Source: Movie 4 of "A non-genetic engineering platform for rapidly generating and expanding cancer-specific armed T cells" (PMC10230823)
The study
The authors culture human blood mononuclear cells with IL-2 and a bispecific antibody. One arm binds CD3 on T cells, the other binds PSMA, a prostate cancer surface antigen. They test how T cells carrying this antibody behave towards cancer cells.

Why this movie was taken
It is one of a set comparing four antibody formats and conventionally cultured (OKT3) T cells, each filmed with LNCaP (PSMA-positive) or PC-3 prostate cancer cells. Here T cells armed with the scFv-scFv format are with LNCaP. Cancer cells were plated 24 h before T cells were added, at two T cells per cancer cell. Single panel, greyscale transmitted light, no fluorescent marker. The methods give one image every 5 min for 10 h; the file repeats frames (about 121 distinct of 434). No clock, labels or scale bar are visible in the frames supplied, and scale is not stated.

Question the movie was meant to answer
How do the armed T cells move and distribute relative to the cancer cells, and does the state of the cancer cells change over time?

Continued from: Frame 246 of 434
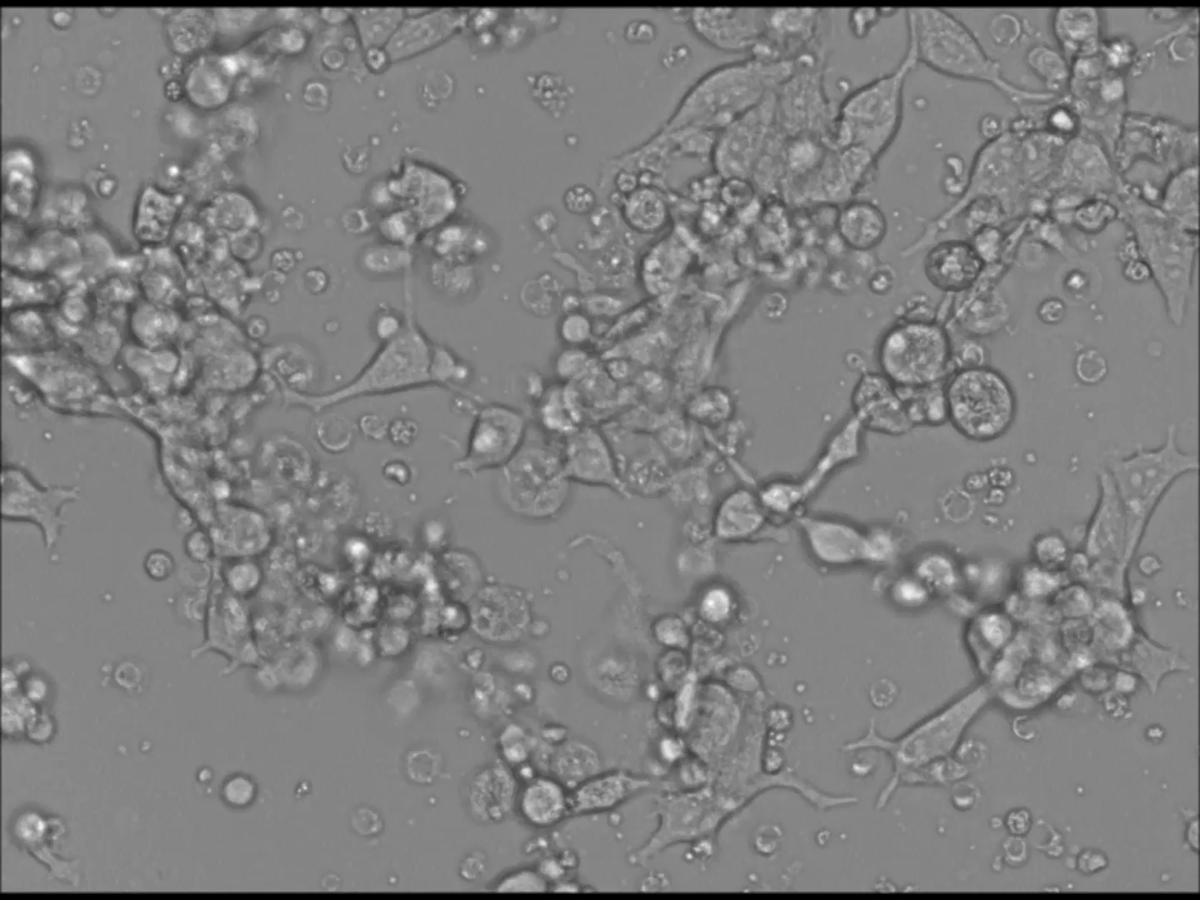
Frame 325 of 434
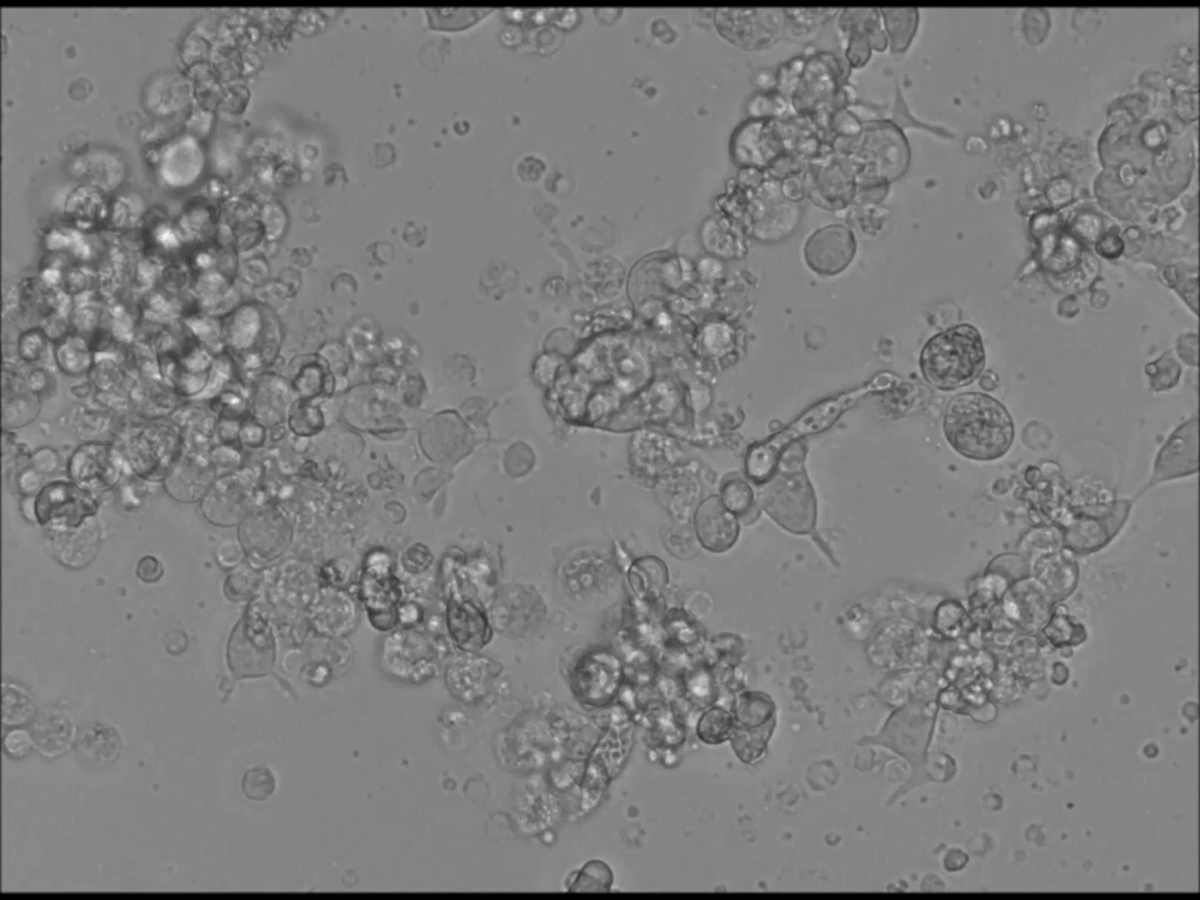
The LNCaP culture is nearing collapse: over about 110 minutes, late holdouts succumb and contracted islands break down into heaps of rounded cells, pale balloons and granular remnants. The left mass loses its taut, anchored border, as expected when injured cells release adhesions that had held their actomyosin tension. At its lower corner, an oval cell touched by dark-rimmed cells loses its firm outline and swells into a pale, granular balloon within about 5 minutes; it does not recover over the next 20, which fits abrupt membrane failure.

The triangular cell and upper-right flat cells were probably delayed and not resistant: the first has lost its broad arms under clustered lymphocytes, and much of the second has rounded and ballooned. Refocusing exaggerates the pallor, but not these shape changes.

Lymphocytes remain mostly on the islands, probably held by targets and one another. Two granule-filled spheres still stand at the right-hand chain with firm outlines. The lower has held since the last look, so swelling need not mean rapid lysis; the upper is darker and smaller than before and may be a neighbouring rounded cell. A few elongated cells stay attached.

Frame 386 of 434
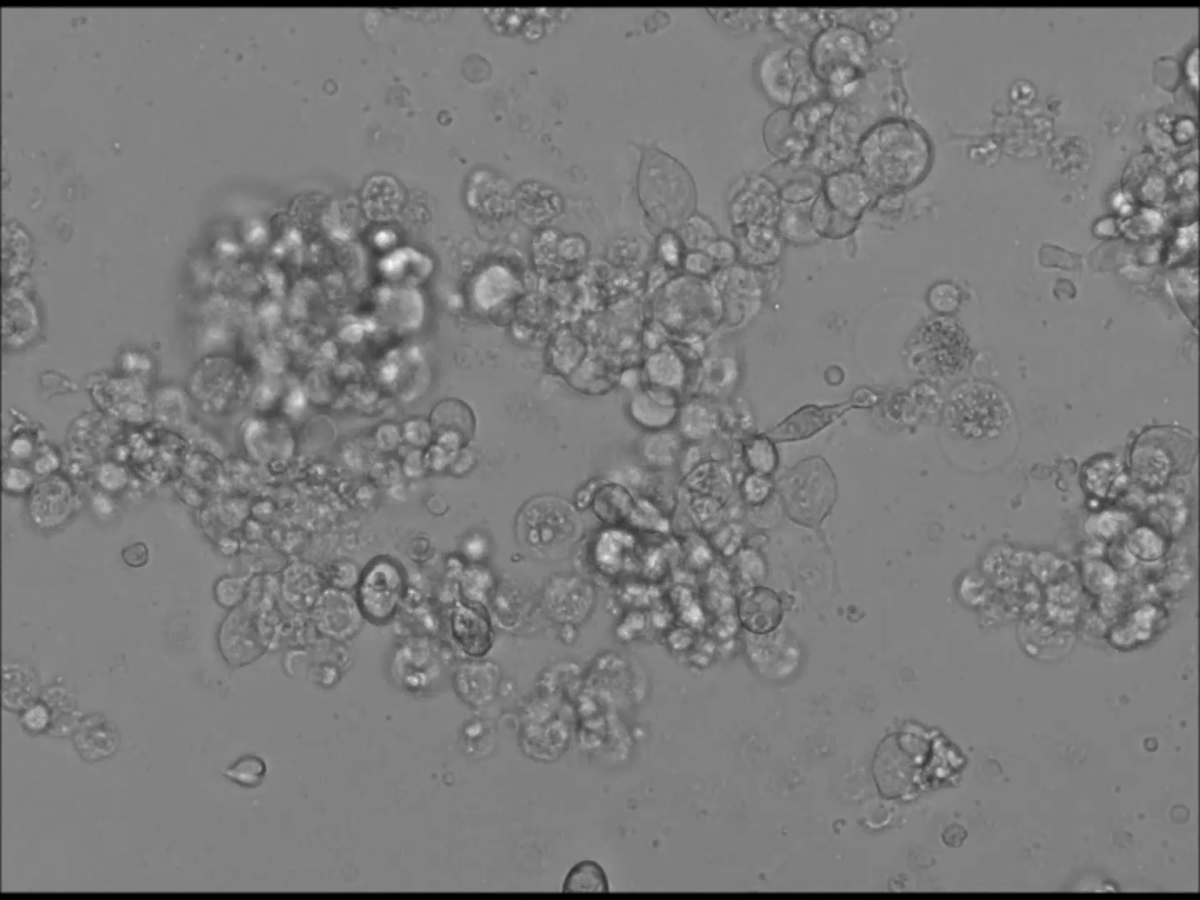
The remaining LNCaP islands are letting go of the substrate and balling up, while swollen cells break down over about 85 minutes. The left mass, earlier a broad heap, becomes a compact rounded aggregate and separates from a layer of granular remnants below it. Its blurred upper parts suggest that it is also lifting off. Failing LNCaP adhesion, with cells still bound to one another and to lymphocytes, would explain this; residual contraction and medium flow could help.

The lower-right mound loses its last spread, anchored cell and draws toward the right-hand heap, leaving a ballooned cell with a granular cluster behind.

The two granule-filled spheres were delayed rather than stable. The lower becomes pale and granular first; the upper loses its firm outline later, consistent with secondary necrosis, though permeability is unmeasured.

Lymphocytes remain concentrated on the clusters. One LNCaP spindle still keeps its process beside them, so killing is not visibly complete.

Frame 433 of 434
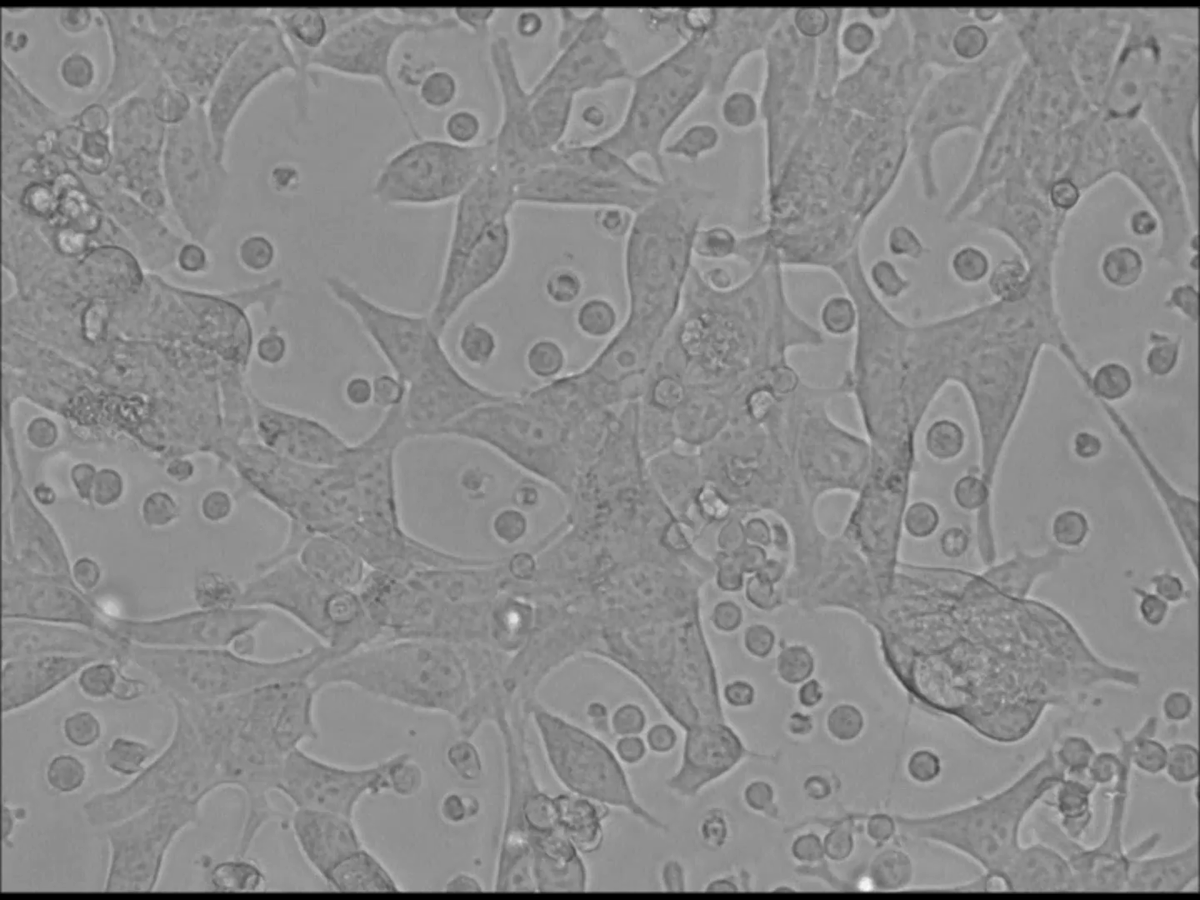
The last hour of culture continues LNCaP breakdown, with no sign of rescue. The intact, spread network now shown is the starting scene returning as the file loops: the same cells, swollen granular mass and scattered lymphocytes as at the outset. It is not regrowth, and it offers a direct before-and-after comparison.

Just before the loop, the detached left aggregate shifts toward the central island until their edges meet. Below them, a heap of granular remnants slides toward a pale, ballooned cell. Both have probably lost their anchorage, so medium flow or pulling by attached cells could move them. Blurred upper parts still suggest a raised, piled-up aggregate.

Killing is extensive but not visibly complete: the spindle cell beside the central cluster keeps its process, and a cell on the upper island keeps a long thin tether. Lymphocytes remain concentrated on the islands. Contact followed by collapse supports T-cell killing, but this movie alone cannot show PSMA dependence; the PC-3 comparison would test that.

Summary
Lymphocytes carrying the CD3–PSMA bispecific search among adherent LNCaP cells, gather at their edges and probably kill by perforin–granzyme injury, although no marker shows the antibody or these molecules. Times assume one distinct image every 5 min. Within the first 30 min (frames 1–23), lymphocytes crawled, clustered and made both lasting and brief contacts while the cancer network stayed largely intact. At about 35 min (frame 27), a spindle cell collapsed beneath a lymphocyte knot that had sat there for about 30 min. By 2.5 h (frame 109), LNCaP cells had contracted and blebbed, and the central network had broken, exposing bare substrate. The kymograph places this local clearing at about 1.5–2 h, with clustered cells moving in later. From 3.8 to 5.7 h (frames 163–246), sheets shrank to islands and cells ballooned, suggesting membrane failure. By 7.5 h (frame 325), few spread cells remained; by about 9 h (frame 386), aggregates were detaching. Smooth, cell-free area roughly doubled, from about 20% to 40–45% of the field. The intact scene at frame 433 is the loop, not recovery.

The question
The movie answers both parts visually, but only partly explains them. Lymphocytes begin mostly scattered in the gaps (frame 1), form changing groups at LNCaP edges (frames 9–23), and remain concentrated on contracted islands (frames 246–386). Some of this concentration may reflect cells carried together as sheets retract. LNCaP state changes clearly, from a spread network to contracted, blebbed cells (frame 109), then balloons, granular remnants and detaching heaps (frames 163–386).

Contact preceding collapse supports T-cell killing, but not that the antibody or PSMA caused it, and individual lymphocytes were not tracked. The companion movies, one field each, leave this open. In the one captioned scFv-scFv-armed T cells with PC-3, most target cells stay spread, with some rounding. The one captioned T cells with LNCaP also stays spread, but its separate, granular cells look unlike this network and more like that PC-3 culture. The one captioned T cells with PC-3 shows a network much like this one, and it too retracts into heaps. Either captions are exchanged or cell appearance misleads; until that is settled, killing without the bispecific cannot be excluded. Matched, counted fields of each arm are needed.

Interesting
1. Delayed death. The upper-right sheet stayed spread at frame 109 but largely rounded and ballooned by frame 325, despite lymphocytes nearby. Low PSMA, few productive contacts or accumulated sublethal hits could delay killing; in other tumour cells, most deaths needed several T-cell hits (PMC8410835). The delay is clear, its cause uncertain. Track contacts with live PSMA, calcium and caspase reporters.

2. Different lytic tempos. Some cells contracted and blebbed before collapsing; others ballooned. One granule-filled sphere kept its outline from about frame 246 to 350, then turned pale within 5 min. Apoptosis with secondary necrosis, direct perforin lysis or gasdermin pores could explain this. I am confident of the shapes, not the routes. Combine permeability dye and caspase imaging with perforin, caspase or gasdermin inhibition or knockout.

3. Sheets fail collectively. Neighbouring cells drew into islands that later detached. Injured cells may pull on neighbours through surviving junctions, or cytokines may injure untouched bystanders. Collective retraction is fairly certain, mechanical spread speculative. Use traction imaging, myosin inhibition in targets, cytokine blockade and mixed PSMA-positive/negative cultures.

